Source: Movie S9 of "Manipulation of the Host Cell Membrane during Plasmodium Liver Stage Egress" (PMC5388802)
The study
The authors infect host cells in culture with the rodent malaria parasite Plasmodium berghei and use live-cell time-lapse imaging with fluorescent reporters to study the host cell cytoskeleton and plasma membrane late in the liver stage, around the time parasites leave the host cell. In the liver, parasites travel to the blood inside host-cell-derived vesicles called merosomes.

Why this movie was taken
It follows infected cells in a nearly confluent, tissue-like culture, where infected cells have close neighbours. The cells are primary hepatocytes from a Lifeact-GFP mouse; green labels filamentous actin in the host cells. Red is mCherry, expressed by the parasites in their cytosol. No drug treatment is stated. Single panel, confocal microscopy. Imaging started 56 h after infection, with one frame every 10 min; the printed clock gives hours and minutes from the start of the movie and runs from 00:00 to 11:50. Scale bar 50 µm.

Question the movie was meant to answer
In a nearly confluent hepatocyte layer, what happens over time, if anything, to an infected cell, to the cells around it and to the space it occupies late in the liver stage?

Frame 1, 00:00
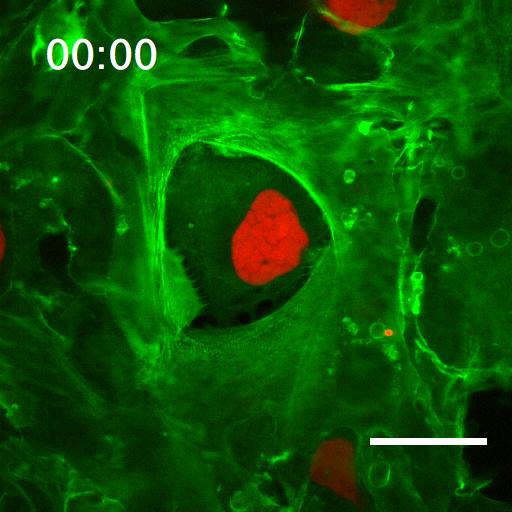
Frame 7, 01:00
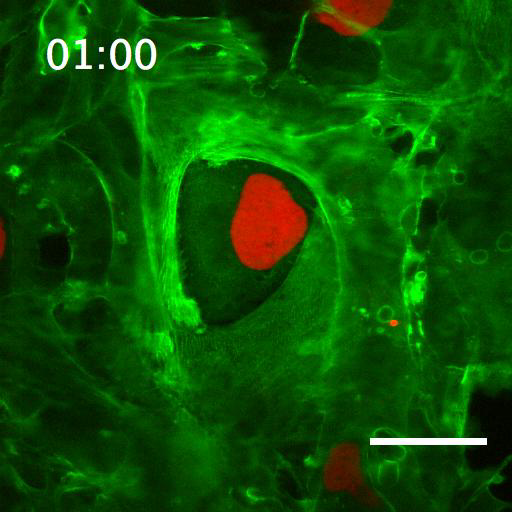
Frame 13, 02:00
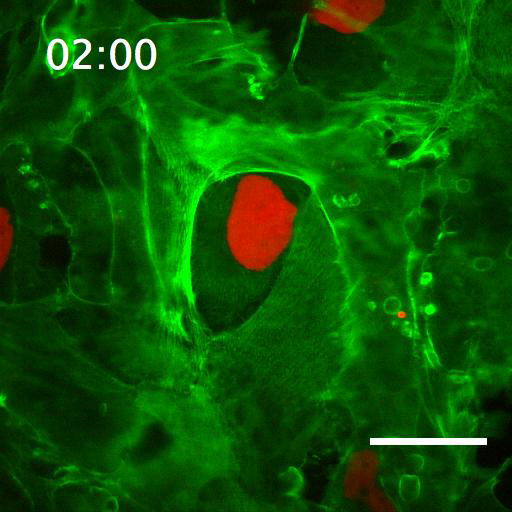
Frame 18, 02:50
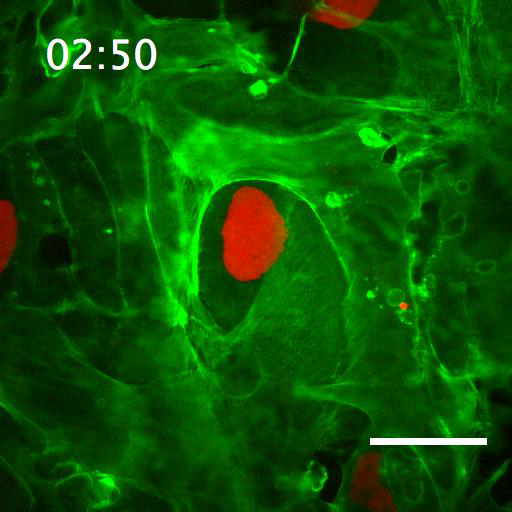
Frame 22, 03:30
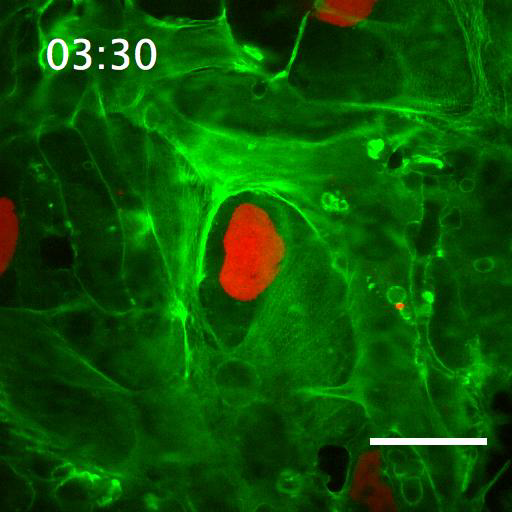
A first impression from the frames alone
Neighbours take over more than half of the infected cell's exposed area before any visible parasite release. Seen: an actin-rich sheet passes its own cable and reaches the parasite's flank by 01:00. The exposed host area more than halves by about 03:00, while the mCherry stays compact and sharply bounded. Known: other epithelia extrude dying cells with basal lamellipodia and actin cables. Inference: neighbours may sense a weakening infected cell hours before vacuole rupture and help to displace it. Caution: the cell already had gaps at its margin, so neighbours may only fill space it gives up.

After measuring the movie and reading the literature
Neighbours overlap one malaria-infected liver cell before egress
In one of two measurable infected mouse liver cells, neighbouring cells took over more than half of the cell's visible footprint in the hours before it came loose, but the other infected cell spread out instead and cells beside a bare gap advanced about as fast on average, so a response to infection is not shown.

A malaria parasite leaving the liver makes its host cell come loose, and the source paper proposes that neighbours then close the gap and squeeze the parasites out. In one of two measurable infected cells here, much of that closing comes before the cell lets go. Two controls inside the movie speak against reading this as a response to infection.

The observation holds for the central cell. Its visible footprint shrinks from about 3880 to 1755 square micrometres between 00:00 and 02:50, and by 60% at 03:30. The parasite stays compact and sharp-edged until 03:40 and breaks up at 04:00. Three sides come in by 16 to 26 micrometres and the bottom stays. Drift is too small to matter.

The sheet does more than touch. From about 02:40 to 03:40 green roughly doubles over the parasite's right rim but not the left, and red is lower there. The sheet stays attached after the infected cell has gone, so it belongs to a neighbour. Whether it lies under or over the cell cannot be told from one plane. In the last ten minutes the overlap is lost, and the hole that opens is wider than the covered outline had been.

Now the controls. A second infected cell, at upper right, moves its borders outward by 6 to 10 micrometres before it detaches. At a bare gap far from the central cell, the cell edge advances 3.5 micrometres per hour, against a mean of 3.7 around the infected cell. Only the sheet side is faster, about 7.5. The reader named equal speeds beside gaps as a refuting result, and on average they are equal. A square gap that stays open and slower borders of one uninfected cell count weakly the other way.

Self-retraction is also open. The cell already had gaps at its margin at 00:00. A hepatocyte in S2 and a HeLa cell in Fig. 1A round up on their own, though three isolated HeLa cells keep most of their outline until parasites scatter. No vacuole marker, z-stack or separate label exists here, so cause and mechanism are untested.

The paper describes and draws closure only after detachment. Neighbours using basal lamellipodia with cables to extrude dying cells is known in MDCK layers, as is squeezing out of Listeria-infected cells. What is left is one new example. The authors filmed 30 events; measuring footprints before detachment in those would show how often it happens.

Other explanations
1. The infected cell draws in by itself and neighbours follow (about 40% as main trigger; overlaps with the best explanation). For: gaps and fine fibres at its margin at 00:00; S2 rounds up at a free edge; Fig. 1A shows a HeLa cell going from spread to round between 00:50 and 02:00. Against: gaps close rather than grow and the sheet overlaps the parasite; HeLa outlines in S4, S7, S8 shrink little before rupture, although those cells are largely rounded already. 2. Spreading of the culture unrelated to infection (about 40%; overlaps with the best explanation). For: bare-gap edge 3.5 um/h against 3.7 um/h for the central cell's mean; a lower-left gap closes by about frame 30. Against: the sheet side is about twice as fast; a square gap near the left cell persists; two automatically tracked borders of an uninfected cell average about 1.5-2 um/h with stretches of about 3 (not hand-checked). 3. Neighbours sense infection and actively displace the cell before rupture (about 12%). For: overlap and the faster sheet side. Against: the gap control and the second cell. 4. Vacuole already broken at 00:00 (about 10%). Against: compact sharp mass until 03:40, while the same cytosolic mCherry scatters at rupture in S7 and S8. No membrane marker here. 5. Focus or drift artefact (under 5%).

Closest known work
Nearest: PMC7810754 (opened in passages): MDCK neighbours send basal lamellipodia under apoptotic cells, with actomyosin cables, early in extrusion. Same geometry and two modes; differs in trigger (laser-induced apoptosis) and cell type. PMC9257086 (opened in passages): uninfected MDCK cells crawl toward and squeeze out Listeria-infected cells late in infection; differs in large bacterial foci. PMC5388802 (opened): same movie; closure after detachment. PMC3164640 (opened in passages): detachment begins almost immediately after vacuole breakdown in infected HepG2; nothing on neighbours in the passages read. Left as new: one liver-stage hepatocyte whose footprint is more than halved before it detaches.

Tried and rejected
Plain thresholding of the footprint leaked and undercounted; replaced by edge tracing. The tracer fails from frame 25 on, so later hole size comes from a dark threshold. The idea that the sheet was the host's own lamella was rejected because it survives the host's departure. My earlier view that uninfected borders were clearly slower was dropped after the bare-gap edge was measured. Left-edge and lower-right infected cells run out of the field and were not counted. Eight searches found no report of this before liver-stage egress; they cover titles and abstracts only.

